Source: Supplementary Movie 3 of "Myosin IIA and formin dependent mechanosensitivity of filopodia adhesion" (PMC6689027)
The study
The authors induce filopodia (thin, actin-based finger-like protrusions) in cultured cells by overexpressing the motor protein myosin X, and test what myosin II and formins do in the growth, lifetime and adhesion of these filopodia.

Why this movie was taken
It is part of the basic description of myosin X-induced filopodia. It shows a live Cos-7 cell (monkey fibroblast-like line) on fibronectin-coated glass. Cos-7 cells lack their own myosin IIA, so it was added by co-transfection. Red: mApple-myosin X. Green: myosin IIA heavy chain with GFP next to the motor head, so that a bipolar myosin IIA filament can appear as a pair of green dots. Actin and the cell membrane are not shown in a colour of their own. No drug is mentioned. Single panel, structured illumination microscopy, 50 frames; the printed clock runs from 00:00 to 04:05 (read as min:s, about 5 s per frame). Scale bar 2 µm.

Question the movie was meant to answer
Where are the myosin IIA filaments relative to the filopodia, and how do the two signals behave over time?

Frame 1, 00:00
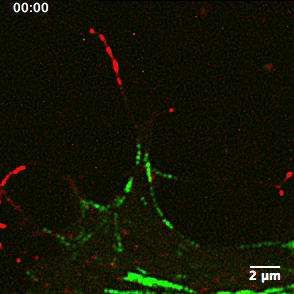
At the edge of this Cos-7 cell, two actin motors occupy different places. Myosin X walks toward the barbed ends of actin, which point to the filopodium tip, so it normally gathers there, and overexpressing it induces filopodia. Myosin IIA instead assembles into bipolar filaments, with heads at both ends roughly 0.3 µm apart, that pull on antiparallel or crosslinked actin. It should therefore work poorly inside a parallel filopodial bundle but well where that bundle's roots meet the cortical network. The movie asks whether myosin IIA sits at those roots, and how both motors behave as filopodia extend, adhere or retract.

At this moment the motors are already segregated. Myosin X fills the outer 4 µm or so of one long filopodium as a string of patches, and marks the tip of a shorter neighbour. Myosin IIA is undetectable in those outer shafts; it begins several micrometres back, where the cell edge tapers toward their bases. Its beaded rows there, with spacing compatible with filament heads, continue along the concave edge, which suggests a tensed contractile arc. Thicker myosin IIA bundles deeper in the cell are probably stress fibres or arcs. Actin is unlabelled, so the shaft between the two signals is mostly inferred, and one frame cannot show whether anything is pulling.

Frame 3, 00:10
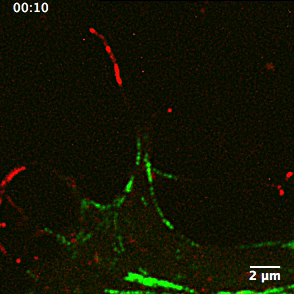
Within the long filopodium, myosin X is being redistributed while the filopodium itself holds its length. The tip moves by less than about 0.1 µm, but the two patches nearest the cell run together into one elongated cluster whose centre lies about 0.15 µm closer to the base. The patch further out stays nearly in place and the stretch between it and the tip dims to about half. The shift of the rear cluster, roughly 15 nm/s, would suit myosin X riding on actin that flows rearward while new monomers add at the tip, as described in other filopodia. Unequal motor exchange along the shaft could also contribute, and actin is unlabelled.

The shorter filopodium's tip edges inward by about 0.1 µm, too little to call retraction.

Myosin IIA barely changes: its rows at the filopodial bases and along the concave edge keep their places. If these filaments are pulling, the load is probably balanced by anchorage, since no net shortening accompanies them.

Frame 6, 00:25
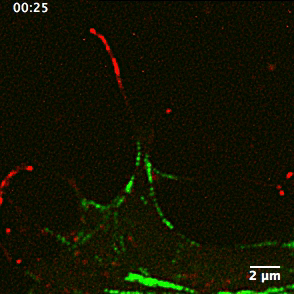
Myosin X keeps redistributing while most of the myosin IIA at the filopodial roots stays put. In the long filopodium the tip holds, but the rear cluster breaks up late in the interval: its brightest part now lies nearer the tip, a thin tail trails toward the cell, and the stretch behind the tip refills. This weakens my earlier picture of simple rearward drift. Motors walking outward, riding back on flowing actin and exchanging with the shaft could all contribute.

In the curved filopodium nearby, a myosin X spot sharpens at the end of the bright arc and shifts about 0.4 µm, mostly after 00:15. A faint myosin X strand runs from a myosin IIA corner toward that end, so this may be a cluster carried cellward rather than a growing tip. Just below, a separate myosin X spot moves about 0.5 µm cellward, by retraction or sideways swing.

One myosin IIA spot appears briefly a few tenths of a micrometre beyond the long filopodium's basal row at 00:15-00:20 and is gone by 00:25, as if a filament had failed to hold there. The other rows barely move, so any pulling would probably come from their turning heads against actin in place.

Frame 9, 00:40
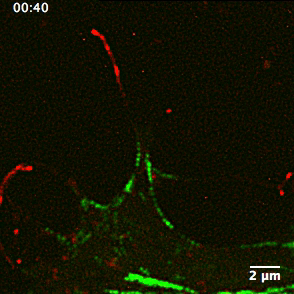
One myosin X spot keeps moving toward the cell, while nearby filopodia hold nearly still. The spot below the curved filopodium travels another 0.5 µm cellward, slowing from roughly 55 to 15 nm/s by 00:40. Its path lines up with a row of myosin IIA near the cell edge, so shortening of a filopodium toward that row now looks likelier than the sideways swing I allowed earlier. The row itself does not advance, which would suit anchored filaments reeling in actin, but disassembly of the actin bundle could shorten it too.

In the curved filopodium, the end spot stops. Myosin X in the arc catches up by about 0.3 µm and joins it by 00:40, so motors can regroup without the end moving.

In the long filopodium, the rear cluster thins and the tip sits about 0.1 µm nearer the base, too little to call retraction. Myosin IIA remains at the bases and undetectable in the outer shafts, so position alone does not predict which filopodium shortens.

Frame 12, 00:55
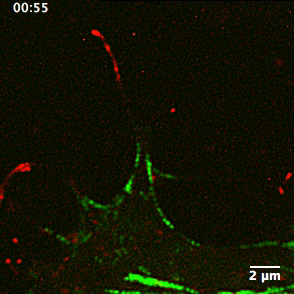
At least one filopodium now seems to be retracting with its myosin X. Below the curved filopodium, a faint myosin X-lined shaft carries a cluster about 1 µm cellward from 00:45 to 00:55, mostly in the last 5 s (about 140 nm/s), and the shaft beyond it disappears. That speed is near the 110 nm/s median reported for retracting myosin X spots in U2OS cells [PMC11527427]. A myosin X spot 0.7 µm away stays fixed, so the cell as a whole is not shifting. No myosin IIA row is visible along this shaft; actin disassembly or pulling from an unseen base could both drive it.

The spot I tracked earlier pauses, then jumps about 0.5 µm after 00:50, without getting closer to the myosin IIA row, so my reading of shortening toward that row is weakened.

In the curved filopodium, myosin X packs behind a nearly stationary end as the arc dims. The long filopodium's tip also holds while its rear cluster splits. Its shorter neighbour's tip spot moves about 0.3 µm outward, in line with its own faint shaft, so a small extension or a myosin X shift along the bundle is likelier than a sideways swing. Myosin IIA stays at the bases throughout.

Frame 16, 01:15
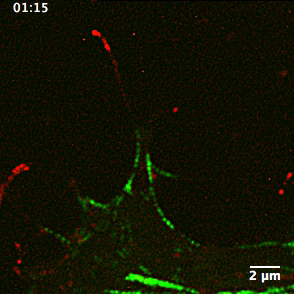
Myosin IIA extends its row outward at the root of the long filopodium while myosin X leaves that filopodium's inner shaft. Two new myosin IIA spots appear beyond the end of the basal row between 01:05 and 01:15 and carry it about 0.7 µm farther toward the filopodium. They sit roughly 0.3 µm apart, as the two head groups of a single bipolar filament would, so one filament may have assembled there or been drawn in from the cell.

The long filopodium's tip holds within about 0.05 µm while the rear clusters fade steadily, leaving a faint strand toward the base. The patch behind the tip brightens only slightly and the filopodium's total myosin X falls by about a fifth, so detachment or defocus probably explains more of the loss than motors walking outward. In the curved filopodium the opposite happens: the packed end cluster breaks into beads and lengthens back along the arc.

Below it, the cluster carried cellward earlier continues another 0.8 µm or so, slowing from roughly 75 to 30 nm/s, and passes the neighbouring spot, which still stays fixed. Retraction therefore remains the best reading, and the slowing could mean growing resistance or a nearly shortened bundle. The spot tracked from the start pauses until 01:05, then shifts about 0.35 µm and elongates.

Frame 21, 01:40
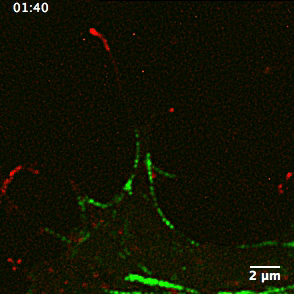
A myosin X cluster breaks away from the end of the curved filopodium and moves about 0.6 µm toward the myosin IIA corner, along the line of the faint myosin X strand noted earlier. A gap opens around 01:25-01:30, most of the travel follows by 01:35 (about 80 nm/s), then the cluster slows and stretches out. This supports transport toward the cell rather than tip growth, either on rearward-flowing actin or as a small protrusion retracts. At the corner, myosin IIA brightens and starts to line an edge running inward from about 01:25, probably by filaments assembling or gathering there; whether this pulls on the cluster remains unproven.

Below, another myosin X cluster moves about 1 µm along an elongating, then fragmenting path and ends beside the still-fixed spot. It does not approach the myosin IIA row, so shortening or sideways collapse of its shaft are both possible.

The long filopodium's tip creeps outward about 0.2 µm while its patches smooth into a dimmer strand and the inner shaft fades further. Its shorter neighbour's tip spot draws back about 0.25 µm along its shaft. The basal myosin IIA row keeps the outward extension it has just gained, its end spots still in place, so the new filament is now part of the row and not a flicker.

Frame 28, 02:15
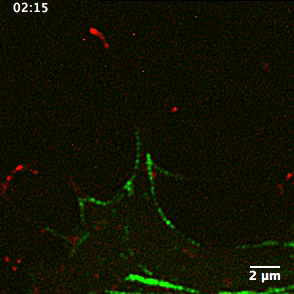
Movement of myosin X toward the cell largely stalls, while myosin IIA rearranges modestly at its usual places along the edge. The cluster that left the curved filopodium stays within about 0.2 µm. Myosin X refills the gap behind it by 01:45, then thins again as the arc breaks into beads, so the cluster probably remained on a continuous actin track and was not steadily carried to the corner. Below, the cluster that had travelled cellward drifts back about 0.3 µm, then partly returns, so continuous retraction no longer fits.

The long filopodium holds its tip while myosin X fades from the inner shaft and beads up nearer the tip. Its shorter neighbour's tip spot shoots about 0.5 µm outward from 01:55 to 02:05, leaving a faint myosin X trace behind it on the same line, then comes about two thirds of the way back. That fits a brief extension and retraction, or myosin X sliding along the bundle, better than a loose sideways swing.

The myosin IIA row running inward from the corner strengthens further after 02:00, and a faint side row lengthens outward by roughly 0.4 µm while dimming. Filament assembly or realignment could explain either change; neither coincides with the long filopodium shortening.

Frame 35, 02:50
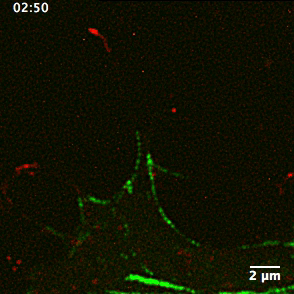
Myosin X shifts along the curved filopodium while the myosin IIA behind it stays in place. The leading edge of its bright cluster advances about 1.2 µm along the arc toward the cell edge, sending out a thin strand by 02:30 that fills into a bar by 02:40, as the opposite limb of the arc fades. Walking, carriage on flowing actin, or loss and rebinding could each do this; which end is the tip is uncertain. The detached cluster edges back only about 0.25 µm, and the bar runs past beside it, so it probably sits on a separate bundle or side branch, contrary to my last note's continuous track.

In the long filopodium, the tip slips back about 0.1 µm by 02:30 and regains it by 02:50, so its length is unchanged. The bead behind it drifts about 0.35 µm toward the base by 02:40, roughly 15 nm/s, then spreads into a dim strand. A slow drift away from a tip that holds its position is what rearward actin flow with assembly at the tip would give, though motor exchange could mimic it. The neighbour's spot rounds up, and the three lower clusters barely move, so retraction there has paused.

Myosin IIA rows keep their extent; a small gap at the corner is open by 02:30 and stays open, possibly through filament turnover.

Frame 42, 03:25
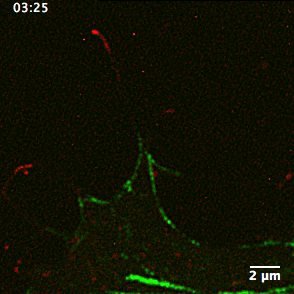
The myosin IIA around the long filopodium's root shifts slightly inward, and the filopodium's tip retreats by about the same amount. The outer end of the basal row draws back about 0.2 µm and its upper part bows about 0.1 µm toward the row across the neck. A faint myosin IIA bridge appears between them at 03:20, reaching from the facing row's outer end. The rows themselves close by less than 0.1 µm, so a new filament spanning the neck explains most of the narrowing; contraction of a shared actin network may add a little. The tip moves inward about 0.2 µm, and a faint myosin X strand extends about 2 µm down the inner shaft after 03:15. Rearward actin flow, pulling from the root or renewed motor binding would fit; this is not yet sustained retraction.

Its shorter neighbour's tip spot draws back about 0.3 µm after 03:00, smearing along its own shaft and dimming, through retraction, motor loss or defocus.

In the curved filopodium, the bar's end draws back about 0.3 µm by 03:10 and the detached cluster follows by about 0.4 µm after 03:15, so the whole structure may be shortening or swinging.

Below, the spot I had tracked from the start moves about 0.9 µm away from the fixed one between 02:50 and 03:05, at 80-90 nm/s, then slips back slightly. A protrusion there has probably extended again, so motion is not steadily cellward.

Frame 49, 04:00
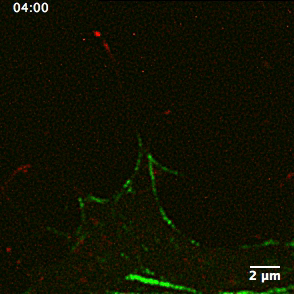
Myosin X in the long filopodium stays mostly in its outer part, while the myosin IIA at the root hardly changes. The faint strand down the inner shaft weakens after 03:30, its inner half fading first and its outer half returning briefly at 03:55, so the spread toward the cell was not lasting. By 04:00 a gap separates the tip cluster from the patch behind it, and the tip has shifted about 0.2 µm inward, still too little to call sustained retraction. Exchange of motors on a lasting actin bundle probably explains this better than bulk flow in one direction.

In the curved filopodium, the detached cluster closes up against the bar by 03:30, then both dim; motor loss, defocus or bleaching could contribute. The shorter neighbour's spot becomes compact again, about 0.2 µm nearer its base, so its earlier smearing was reversible. Of the lower clusters, the spot that had moved outward shifts about 0.2 µm cellward around 03:35, then nearly holds. The fixed spot stays in place but fades. The third vanishes at 03:35, when a fainter spot appears about 0.9 µm farther cellward and soon fades, possibly a last fast retraction.

Myosin IIA rows keep their extent. The faint bridge across the neck is about half as bright by 04:00 and the narrowed gap below it has reopened, so the narrowing I noted earlier was not progressive contraction.

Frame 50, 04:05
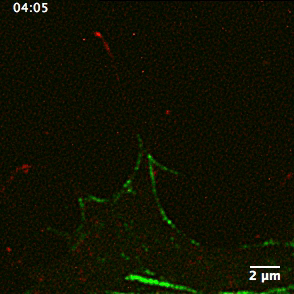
Myosin X rejoins into a continuous streak in the outer part of the long filopodium, while its tip holds within about 0.05 µm. The gap seen at 04:00 was therefore brief, and it fits motors exchanging or shuffling on a lasting actin bundle better than a break in the shaft. The shorter neighbour keeps a compact myosin X spot, and the curved filopodium's bar breaks into clumps without clear travel.

Myosin IIA does not visibly rearrange. Near the cell edge, one pair of dots about 0.35 µm apart persists, as expected for the two head groups of a single bipolar filament. A faint myosin X spot lies beside a basal row, so the motors' separation is strong but not absolute.

Over the four minutes, myosin IIA stayed at the roots and edge while myosin X moved within largely persistent filopodia. That placement would suit anchoring or tensioning the bundles from their bases, but without force measurement or myosin II inhibition the movie cannot show it.

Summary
Myosin X moves along parallel actin bundles toward their tips. Bipolar myosin IIA filaments instead suit the crosslinked network where those bundles root. In this Cos-7 cell the two motors stayed largely segregated for four minutes. Myosin X filled the outer 4 µm of the long filopodium at 00:00, left the inner shaft by 01:40 and spread back faintly around 03:15-03:30. By 04:05 it mainly occupied the outer 2 µm. The tip slipped inward about 0.2 µm by 01:15, regained that by 01:35 and held until about 03:00, then retreated about 0.5 µm, so the filopodium largely persisted while its motors redistributed. Elsewhere, one myosin X cluster moved cellward from 00:45 to 01:15, probably by retraction, another moved outward from 02:50 to 03:05, and the shorter neighbour's tip spot moved out and back along its own shaft. Myosin IIA rows held their general positions at the filopodial bases and concave edge, but one gained about 0.7 µm at the long filopodium's root at 01:05-01:15, and others remodelled at the corner and neck. Both signals dimmed, partly perhaps through bleaching. Anchoring or tensioning the bundles is a plausible role for myosin IIA, but no force was measured.

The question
The movie answers where clearly for this field, and how the signals behave only partly. Myosin IIA filaments line the roots of the central filopodia and the adjoining edge, and are undetectable in the myosin X-rich outer shafts (00:00, 00:40, 01:40, 02:50, 04:05). Several micrometres separate the two signals along the long filopodium. Myosin X redistributes within seconds, whereas myosin IIA rows persist and remodel locally. Persistent rows need not contain the same filaments throughout. Not every filopodium shows a visible myosin IIA base, and some bases lie outside the field. With actin unlabelled and no perturbation, the movie cannot show whether myosin IIA controls filopodial growth, lifetime or adhesion.

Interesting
Myosin IIA in the row leading to the long filopodium reaches farther out from 01:15 onward. Two new spots, spaced like the heads of one bipolar filament, join its end within about 10 s, and they slip back about 0.3 µm by 03:25. One filament may have assembled on, or been drawn into, the bundle's root. Confidence in the extension is high, in a single filament moderate. Labelling actin and photobleaching myosin IIA would test this.

The myosin IIA side row appears to be the root of another long filopodium. Averaged over the first two minutes, a faint myosin X-lined shaft continues from its end to bright myosin X clusters about 9 µm away. The myosin X spot that persists where the side row branches therefore lies near that root; it could be motors entering the bundle, an adhesion or trapped motors. Its persistence is fairly certain, its meaning is not. Imaging actin, integrin and a myosin X motor mutant would help.

The long filopodium's tip moves little while the shorter neighbour's spot travels out and back by up to about 0.5 µm along its shaft. Different tip adhesion is possible, though different actin assembly or myosin X sliding could also explain it; confidence is low. Paxillin imaging, optical-trap pulling and acute myosin II inhibition could distinguish these.

